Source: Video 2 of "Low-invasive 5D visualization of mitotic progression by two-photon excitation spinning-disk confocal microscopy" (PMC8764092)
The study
The authors build a two-photon spinning-disk microscope that switches between two near-infrared lasers and splits the emitted light, giving four channels. They test it on dividing human and plant cells, using linear unmixing, a calculation meant to separate overlapping fluorophore signals.

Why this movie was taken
It is the three-colour test in a large plant cell. Cultured tobacco BY-2 cells stably express H2B-sGFP (chromosomes), mCitrine-β-tubulin (microtubules) and mCherry-CenH3 (centromeres). The paper's text does not give the display colours; from the labels, magenta is probably chromosomes, green microtubules and cyan centromeres. No drug or other treatment is described. One panel shows a 3D rendering inside a white box outline. Stacks were 30 µm thick in 0.5 µm steps, excited at 920 and 1040 nm, one volume every 60 s for 60 min; the printed clock runs from 00.0 to 60.0 min. No scale bar is visible in the frames supplied.

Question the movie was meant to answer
How do the shape and position of each labelled component change in 3D over time in a dividing plant cell?

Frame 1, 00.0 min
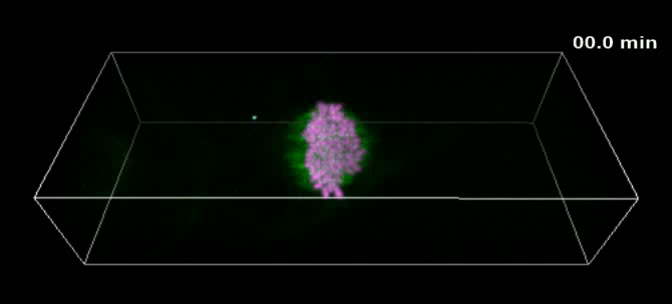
This is a cultured tobacco BY-2 cell, a large walled plant cell that divides without centrosomes. H2B-sGFP marks its chromosomes, mCitrine-β-tubulin its microtubules and mCherry-CenH3 the centromeric chromatin on which kinetochores assemble. In such cells, microtubules organise a broad bipolar spindle that attaches to sister kinetochores from opposite sides, aligns the chromosomes and later draws the sisters apart. Microtubules then form the phragmoplast, which guides vesicles to build a new cell wall between the daughters. The movie follows whether these three parts change together in 3D over an hour of unperturbed division.

The cell is already in mitosis, probably in late prometaphase or metaphase: its chromosomes are condensed and gathered into one thick, ragged plate, with tubulin flanking both faces as the two halves of a short spindle. Rod-like arms project from the plate's edges, as expected when kinetochores are held near the middle while long arms trail free. The paired prongs at its two ends could be arms of neighbouring chromosomes or sisters beginning to part, and one frame cannot decide between them. Centromeres do not stand out within the dense chromatin, so their alignment cannot be judged. The isolated CenH3-channel speck lies away from any chromosome and is probably not a centromere.

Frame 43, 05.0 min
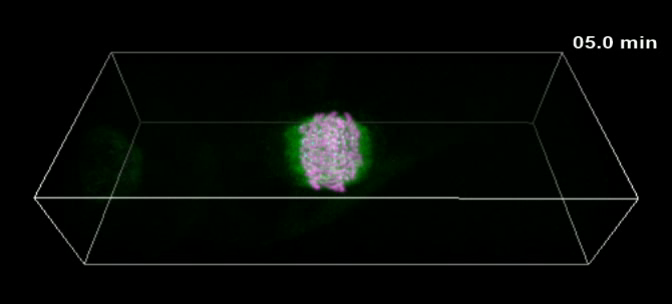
The chromosomes hold at the spindle equator for about three minutes, then rearrange quickly, probably as the cell enters anaphase. Through 3 min the plate keeps its ragged outline and splayed arm pairs at both rims. By 4 to 5 min those arms have been drawn in, the plate has shortened along the equator, and strands run more clearly along the spindle axis. This fits separase having cut cohesin, so that kinetochore microtubules pull sister centromeres poleward and the trailing arms follow. No chromatin-free gap separates two sets yet, so tighter packing in late metaphase remains possible.

CenH3 spots now stand out, some near the pole-facing sides, where leading centromeres would lie. New CenH3 loading is unlikely to explain this within minutes; spreading centromeres or changed signal overlap could. Tubulin forms brighter, smoother caps on both sides, but the spindle has hardly lengthened, so any separation so far probably reflects movement toward the poles rather than pole separation.

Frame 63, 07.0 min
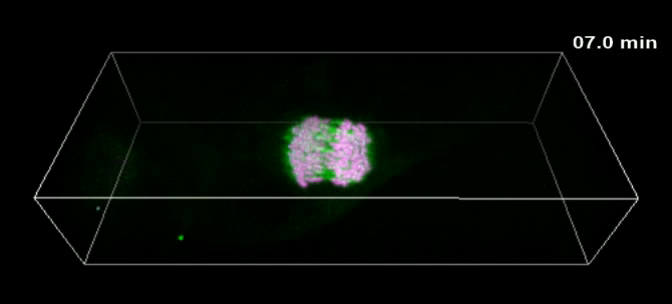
The cell is now clearly in anaphase: its sister chromatids are moving apart as two sets, which makes the earlier alternative of a tightly packed metaphase plate unlikely. At 6 min small chromatin-poor windows open near the equator, and by 7 min they have joined into an irregular, tubulin-filled cleft. Chromatin strands on one side still reach toward the cleft, as expected of long arms trailing their centromeres. CenH3 spots are clearest along the pole-facing edge of that set and sparser on the other, supporting centromere-led movement.

The chromosomes advance into the polar tubulin caps, which thin to narrow rims while the spindle keeps nearly the same overall length. This is mainly anaphase A, probably driven by kinetochore fibres losing tubulin as they shorten. Microtubules between the sets are probably interzonal bundles from which a phragmoplast could develop. The cell may be adding new polymer there, or departing chromatin may simply be uncovering existing bundles; tubulin intensity alone cannot separate these.

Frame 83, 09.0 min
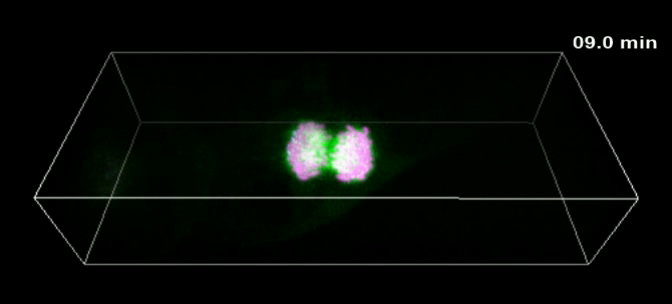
The cell finishes clearing chromatin from its midzone, entering mid-to-late anaphase. Chromatin strands still approach or cross the midline at 8 min, but by 9 min a continuous tubulin-filled cleft separates two compact, rounded sister sets. Each set also narrows across the spindle, probably because its kinetochore fibres converge toward the pole and draw the trailing arms inward; a few arms still project from one set's edge. CenH3 remains clearest along the pole-facing edge of the other set, again supporting centromere-led movement. The outer chromatin edges advance only slightly, so there is still little sign of marked spindle elongation.

Tubulin is now densest in the core of the cleft, while the cleft's rim is nearly empty. This fits antiparallel microtubules gathering centrally as phragmoplast precursors. Tubulin signal also strengthens over the inner part of each set, suggesting midzone bundles extend among the chromosomes, although projection or incomplete unmixing of GFP from mCitrine could contribute. No cell plate can be inferred, because no membrane or wall is labelled.

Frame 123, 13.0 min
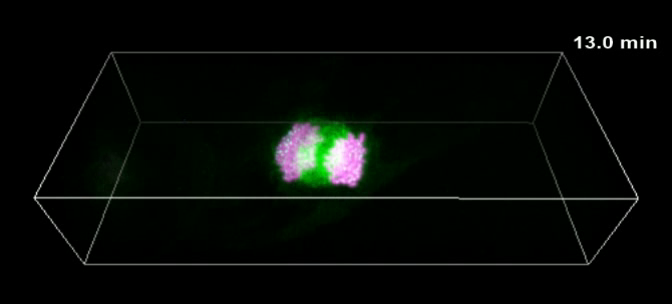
The cell is passing from late anaphase toward telophase and is building what is probably an early phragmoplast between its sister chromosome sets. Tubulin appears in the formerly empty rim of the cleft by 10 min, joins the central core by 11 min, and by 13 min forms a broad barrel about as wide as the chromatin. The sets' outer edges separate only slightly meanwhile, so uncovering of existing bundles is now a weaker explanation. Microtubules are probably being nucleated and bundled in the midzone; in other plant cells, augmin with γ-tubulin and MAP65 do this.

Tubulin overlap retreats from the pole-facing chromatin and concentrates on each set's midzone side, while the polar rims fade. This fits kinetochore fibres disassembling as polymer shifts to the midzone, although viewing angle affects the overlap. CenH3 spots remain on the pole-facing side of one set. The other set's H2B signal is saturated over much of its area, so missing CenH3 spots there say nothing about its centromeres; an arm still projects from it. The chromatin looks condensed, with no clear sign of nuclear re-formation.

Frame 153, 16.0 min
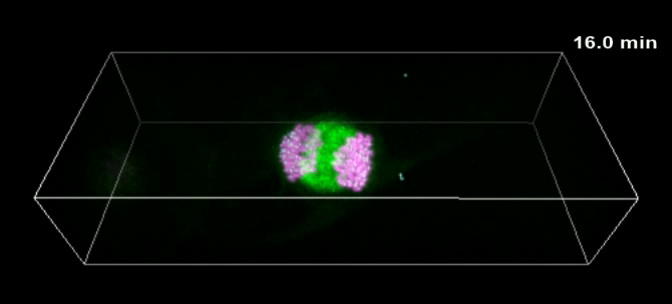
The cell is consolidating its early phragmoplast, a solid barrel of microtubules between the sister chromosome sets. Tubulin strengthens around the barrel's rim from 14 min, and by 16 min rim and core are similarly bright, with the rim bulging slightly past the edges of the chromatin. This fits continued nucleation and bundling of microtubules at the periphery. The centre has not cleared into the ring expected once a phragmoplast expands outward around a maturing cell plate.

The inner chromatin edges draw back and widen the cleft, while the outer edges barely separate further. The sister sets are therefore probably drawing in their trailing arms and compacting; the projecting arm also shortens. Tubulin overlap fades over one set especially, although H2B stays bright, which weakens incomplete GFP unmixing as its main cause. Microtubules are probably leaving the chromatin as the barrel becomes a separate structure. CenH3 remains clearest toward one pole, and nuclear re-formation is still not evident.

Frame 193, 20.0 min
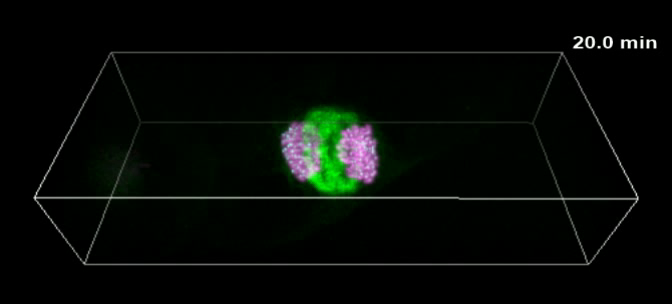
The phragmoplast is now growing outward and may be starting to clear at its centre, while the whole division apparatus begins to turn. Its microtubule barrel bulges further past the chromatin through 18 min and extends well beyond both sets' edges by 20 min, while gaps open in its core at 19 min and join into an irregular, tubulin-poor seam by 20 min. This fits new microtubules nucleating at the margin while older ones depolymerise inside; in Arabidopsis the phragmoplast likewise passes from a solid disc to a ring [PMC11074315]. The seam could instead be the midline where opposing microtubule ends meet, and two time points cannot settle which.

The sister sets draw about a tenth further apart until 18 min, when their centres are at their widest spacing. Both plates and the barrel between them swing together by about 25° in this view between 16 and 20 min, so they behave as one connected unit. Tubulin overlap on one set narrows to its inner edge by 18 min, then broadens again; this turning may explain it and weakens the earlier inference that microtubules were leaving the chromatin. CenH3 spots now show on both sets, including the pole-facing part of the second, consistent with centromeres having led both.

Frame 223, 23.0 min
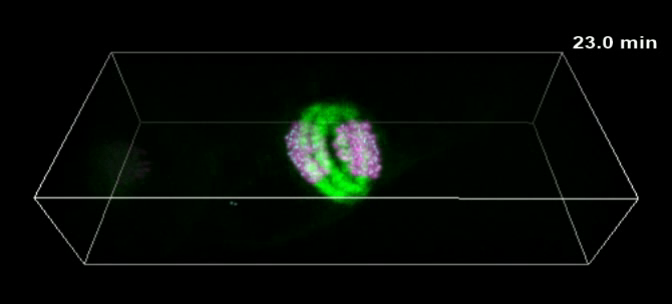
The phragmoplast is changing from a solid barrel into a hollow, expanding ring as it goes on turning with the chromosome sets. Its microtubules stay dense around the margin, which extends a little further past the chromatin. Meanwhile the core seam narrows to a thin curved line around 22 min, then opens by 23 min into a wide tubulin-poor crescent framed by a tilted tubulin band. This makes central clearing more likely than a simple midline between opposing microtubule ends, although turning also swings the opening into view and exaggerates how fast it forms. Older microtubules are probably depolymerising where the cell plate is maturing, while new ones nucleate at the rim and carry vesicle delivery outward; no plate is labelled to confirm it.

Tubulin over one sister set resolves into bands roughly parallel to the ring, and patches appear over the other's inner part. The near wall of a tilted, widening ring passing in front of the chromatin could explain this, as could microtubules growing near the re-forming nuclei. Both plates tilt further in step with the ring, and their centres come about a tenth closer in this view. That probably reflects the division axis turning in depth rather than the sisters moving back together. CenH3 stays clearest on one polar side.

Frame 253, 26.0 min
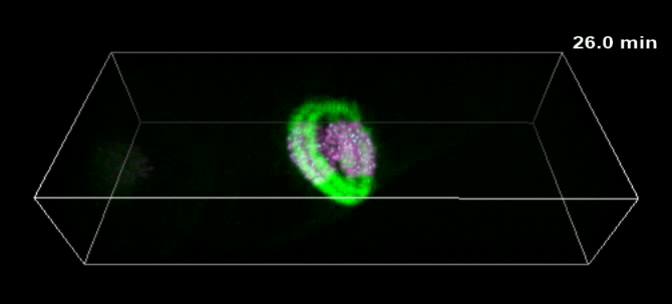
The phragmoplast has become an open ring whose margin keeps moving outward as its centre clears. Tubulin in the core falls steadily from 24 to 26 min, so H2B-marked chromatin shows through the hole, while the rim advances modestly past both sister sets. This strengthens the case for central depolymerisation coupled to new nucleation at the rim, probably following the maturing, unlabelled cell plate.

The ring wall over one sister set now reads as two parallel bands continuous with the rim on either side, so that overlap is mostly the near wall crossing in front of the chromatin, not microtubules among the chromosomes. The narrow tubulin-poor line between the bands is probably the phragmoplast midline, where the opposing arrays meet, distinct from the wider central clearing.

The ring and both nuclei-to-be are turning inside the cell. The sister centres come almost a fifth closer in this view from 23 to 26 min, about a third closer than at 18 min, while a faint neighbouring nucleus and the faint tubulin outline of the cell stay put. The sisters have not shrunk, so the division axis is probably swinging toward the line of sight. In other BY-2 cells phragmoplasts tilt while endoplasmic microtubules reach the cortex, and such tilting is proposed to correct a skewed spindle [PMC1087477]; whether that is happening here is a guess. CenH3 spots appear more widely across one set, as a changed view would produce.

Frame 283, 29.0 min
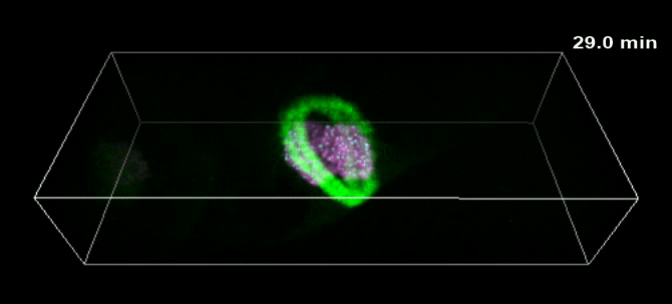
The phragmoplast continues as a widening ring, with its microtubules increasingly confined to the margin. Between 26 and 29 min its rim advances gradually on opposite sides, while the central opening enlarges and the wall crossing one sister set becomes a narrower band. Polymer loss on the inner side therefore seems to outpace growth at the outer edge. In other plant cells this turnover carries vesicle delivery outward as the cell plate spreads. The tubulin-poor line between the two bands becomes less distinct; a turned or thinning wall could hide the midline without the opposing arrays having merged.

Tubulin over the other set weakens but persists in patches. That set's H2B area looks broader and more open, with scattered CenH3 spots. Early chromatin decondensation is possible, but the retreating wall and changed view also expose more of it, and its abruptly straight edges make its size unreliable. The sister sets hardly separate, and the rim's side-to-side brightness difference need not mean unequal polymer.

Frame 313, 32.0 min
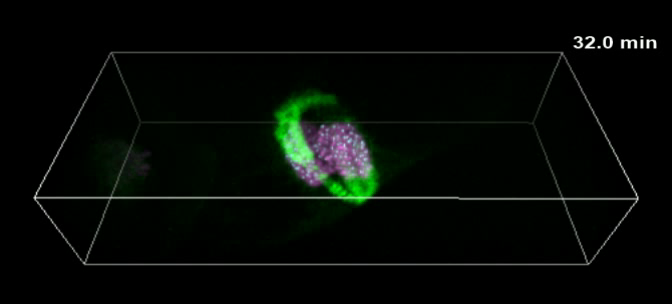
The phragmoplast is changing from a closed ring into separate arcs. Tubulin on its far side fades from 30 min and is almost gone by 32 min. The near wall narrows where it crosses one sister set by 31 min, then breaks there by 32 min. The surviving arcs stay dense and move only slightly outward, so the loss is local rather than general. In other BY-2 cells, an expanding phragmoplast often reaches the parental wall unevenly and disassembles first where the cell plate attaches. That is a plausible cause here, but neither plate nor wall is labelled. Because the gaps lie on opposite sides and one arc ends bluntly, parts of the widening ring may instead have left the imaged depth.

Chromatin and CenH3 spots persist where the near wall vanished, supporting its earlier reading as a layer in front of that set. The sister sets otherwise barely change, and the stable, dotted H2B area adds no clear evidence of decondensation.

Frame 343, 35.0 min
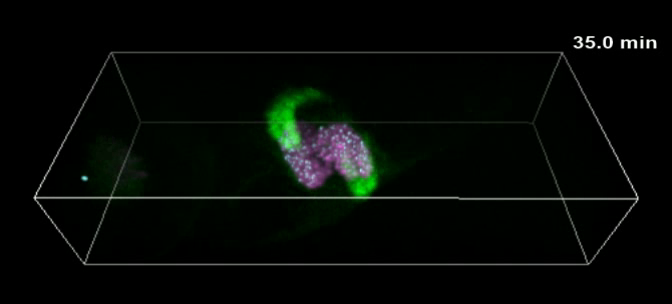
The phragmoplast keeps breaking down into two shorter arcs, with microtubule loss spreading from the gap on its near side. The small tubulin bundles in this gap fade almost in place between 33 and 34 min and are gone by 35 min. The arc crossing one sister set shortens toward its other end, while the opposite arc is reduced to a compact remnant. The far-side tail also thins, yet the surviving outer margin still edges outward. This fits local depolymerisation spreading along the ring, probably as more of the unlabelled cell plate reaches the parental wall. Exit from the imaged depth remains a serious alternative, because even a small expansion of a clipped ring would quickly widen such gaps.

The retreating arc uncovers more H2B and CenH3 spots without visibly displacing them, so these centromeres were already there. The sister sets hold their size and spacing. Nuclear re-formation may be under way, but no nuclear envelope is labelled and decondensation is still not clear.

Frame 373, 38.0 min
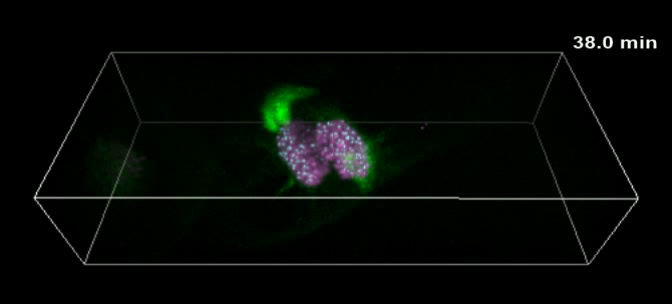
The cell is dismantling most of its remaining phragmoplast, while a fainter microtubule array begins to appear around the daughter chromosome sets. The larger arc loses tubulin where it crossed one set and has cleared it by 37 min, yet stays dense beyond and edges slightly outward. The opposite remnant holds until 36 min, then dims and thins almost in place by 38 min, which favours depolymerisation there, although exit from the imaged depth is not excluded.

By 37 to 38 min, faint tubulin lines the pole-facing edge of the set beside that remnant, and thin strands project from both sets. In other BY-2 cells, microtubules grow from re-formed nuclear surfaces late in cytokinesis, helping position nuclei and rebuild the cortical array. Tubulin freed from the phragmoplast could feed such growth here, but its fading could also simply unmask existing strands.

CenH3 spots appear crisper and widely scattered over both sets, partly because overlying tubulin has gone. The sets keep their size and spacing, so decondensation remains unproven.

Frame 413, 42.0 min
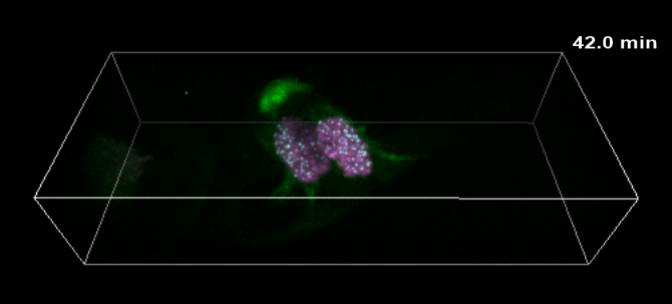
The cell is finishing phragmoplast disassembly while rebuilding an interphase-like microtubule array around its daughter chromosome sets. The remnant beside one set fades through 40 min and is nearly gone by 41 min. The tubulin lining that set's pole-facing edge fades with it, so my earlier reading of this lining as new nuclear-surface growth is weakened; it was probably part of the remnant. The larger arc loses its end nearest the chromatin and shrinks outward, leaving a dimmer crescent that may mark the last stretch of cell plate still advancing, though exit from the imaged depth could add to the loss.

Strands from both sets, in contrast, become more distinct: one projects from the pole-facing side by 40 min and persists, while others thicken at the opposite set. This favours real growth or bundling over simple unmasking. In other BY-2 cells, such radial microtubules help link nuclei to the cortex. CenH3 stays scattered but denser along one set's pole-facing side, perhaps retaining anaphase polarity.

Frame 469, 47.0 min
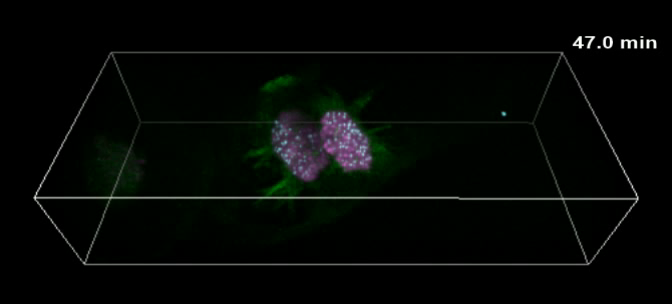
The cell is dissolving the last dense piece of its phragmoplast while a radial microtubule array spreads around both daughter chromosome sets. The remaining arc is still dense at 44 min, then thins quickly to a faint streak by 47 min. Its inner side recedes while its outer edge hardly moves, which fits microtubules depolymerising as the unlabelled cell plate completes its attachment to the parental wall. Exit from the imaged depth remains possible.

Strands lengthen below one set through 45 to 46 min, and new ones fan from the other's end and pole-facing side by 46 to 47 min. A fresh cluster also appears on the first set's pole-facing side. These places had no overlying phragmoplast, so real growth or bundling is now much likelier than unmasking. The long strand seen at 42 min fades, so the array is turning over. In other BY-2 cells, γ-tubulin complexes on re-formed nuclear envelopes nucleate such microtubules. The outward-directed strands support nuclear re-formation indirectly, but H2B shows no clear decondensation and CenH3 spots stay scattered.

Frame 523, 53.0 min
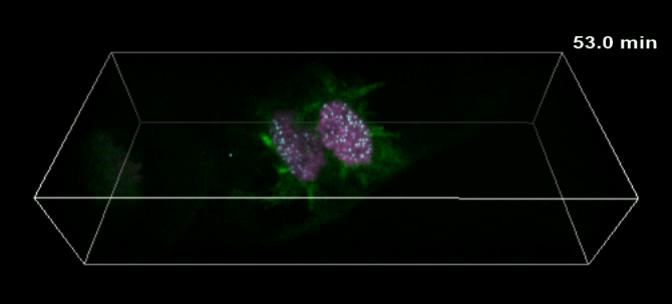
The cell has lost its last visible phragmoplast and is remodelling the microtubules around its two daughter nuclei. The final arc fades almost in place by 49 min and is gone by 50 min, probably because local cell-plate assembly has ended, though exit from the imaged depth remains possible.

Perinuclear microtubules do not simply keep lengthening. On one set's pole-facing side, strands brighten and join into a branched bundle by 50 to 51 min, then condense by 52 to 53 min into short, bright bundles closer to the chromatin, while the long strand below fades. Around the other set, strands keep spreading and some curve by 49 to 50 min. Growth, shrinkage and bundling are probably testing links between nucleus and cortex, as in other BY-2 cells.

That second set's ragged outline becomes a smoother oval about 15% larger in area, the best hint so far of nuclear re-formation and chromatin expansion. It also shifts sideways relative to its sister, by roughly a tenth of its length, while radial strands surround it. Microtubules may be moving this nucleus, but expansion toward one end would also shift its centre, and no force is measured. Its sister's H2B dims without clear enlargement, so decondensation, bleaching or depth could explain that. CenH3 spots stay discrete in both.

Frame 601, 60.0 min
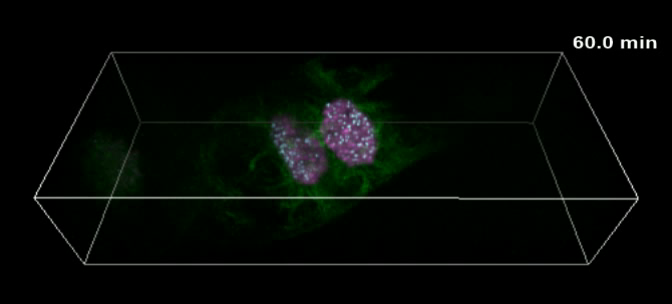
The cell is replacing its short, dense perinuclear bundles with a finer, wider microtubule network, as expected on entry into interphase. On one nucleus's pole-facing side, the two bright bundles shift over the chromatin by 54 to 56 min, fade to a trace by 58 min and are gone by 60 min. Meanwhile thinner, often curved strands spread around both nuclei and well beyond that pole-facing side. Tubulin is probably being redistributed from transient bundles into radial and early cortical arrays. In other BY-2 cells, such microtubules position the nuclei and later guide cellulose deposition. Here the network spreads out to the cell's faint tubulin outline on one side, but no membrane is labelled to confirm contact.

The nuclei now hold their positions, drawing at most slightly further apart, so the earlier sideways shift of the rounder one has stopped. Both have smooth outlines, and the rounder one enlarges by only about a tenth, which modestly supports nuclear re-formation without proving decondensation. CenH3 spots remain discrete and denser along the other nucleus's pole-facing side, so its centromeres probably retain their anaphase polarity.

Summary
This BY-2 cell reuses its microtubules for successive tasks: separating chromosomes, guiding cell-plate assembly and rebuilding an interphase array. Its chromosomes hold at the spindle equator until about 3 min, tighten by 5 min and separate clearly by 7 min. Sister sets advance into polar tubulin while the spindle lengthens by only about a tenth, so separation is mainly anaphase A, probably driven by shortening kinetochore fibres. From 10 to 16 min, microtubules fill the midzone as a solid phragmoplast barrel. From about 17 to 26 min the barrel and both sister sets turn together inside the cell. Meanwhile the barrel clears centrally, from about 19 min, and becomes an open, widening ring by 26 min, consistent with growth at the rim and depolymerisation inside. The ring breaks into arcs around 32 min, and its last visible part is gone by 50 min, probably as the unlabelled cell plate reaches the parental wall. From about 40 min, radial strands grow around the chromosome sets; by 60 min a fine network surrounds two smooth, probably re-formed nuclei.

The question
The movie answers the question partly. It is clear for microtubules, which change from polar caps (0 min) to barrel (13 min), tilted ring (26 min), arcs (38 min) and perinuclear network (60 min). It is also clear for chromosomes, which go from one ragged plate to two compact sets and then smooth ovals. The sets separate until about 18 min, come a third closer in this view by 26 min as their axis turns, and partly recover that spacing by 60 min as one nucleus enlarges and shifts. Centromeres are answered least well: CenH3 is obscured at metaphase, appears along one set's pole-facing edge at 7 to 13 min while very bright H2B masks the other, and shows as scattered spots by 38 min, but individual centromeres cannot be followed. Without a scale bar or rotated views, one oblique projection leaves true distances, turning angles and exit from the imaged volume uncertain.

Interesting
First, the whole division apparatus turns at 17 to 26 min while a neighbouring nucleus and the cell outline stay put. This could be tilt correction toward the planned division site, as proposed from other BY-2 cells [PMC1087477]. I am confident in the turning, but not in its angle or cause. Marking the preprophase-band site before mitosis and measuring the axis in 3D would show whether the ring turns toward it; cutting the microtubules from the former poles to the cortex would test what turns it.

Second, the phragmoplast disassembles unevenly: gaps open by 32 min, yet one arc persists until about 49 min. Polarised cell-plate attachment, perhaps following from the turn, could explain this. I am moderately confident in the local loss, less in its cause, because the ring may leave the imaged depth. Deeper stacks with FM4-64 to mark the plate and membrane would test it.

Third, CenH3 stays denser on one nucleus's pole-facing side through 60 min. This could be a retained anaphase (Rabl-like) arrangement that shapes interphase chromatin. Confidence is moderate for that nucleus and low for its sister, where the spots are nearly evenly spread. Measuring 3D centromere positions into G1, with a telomere marker, would test it.

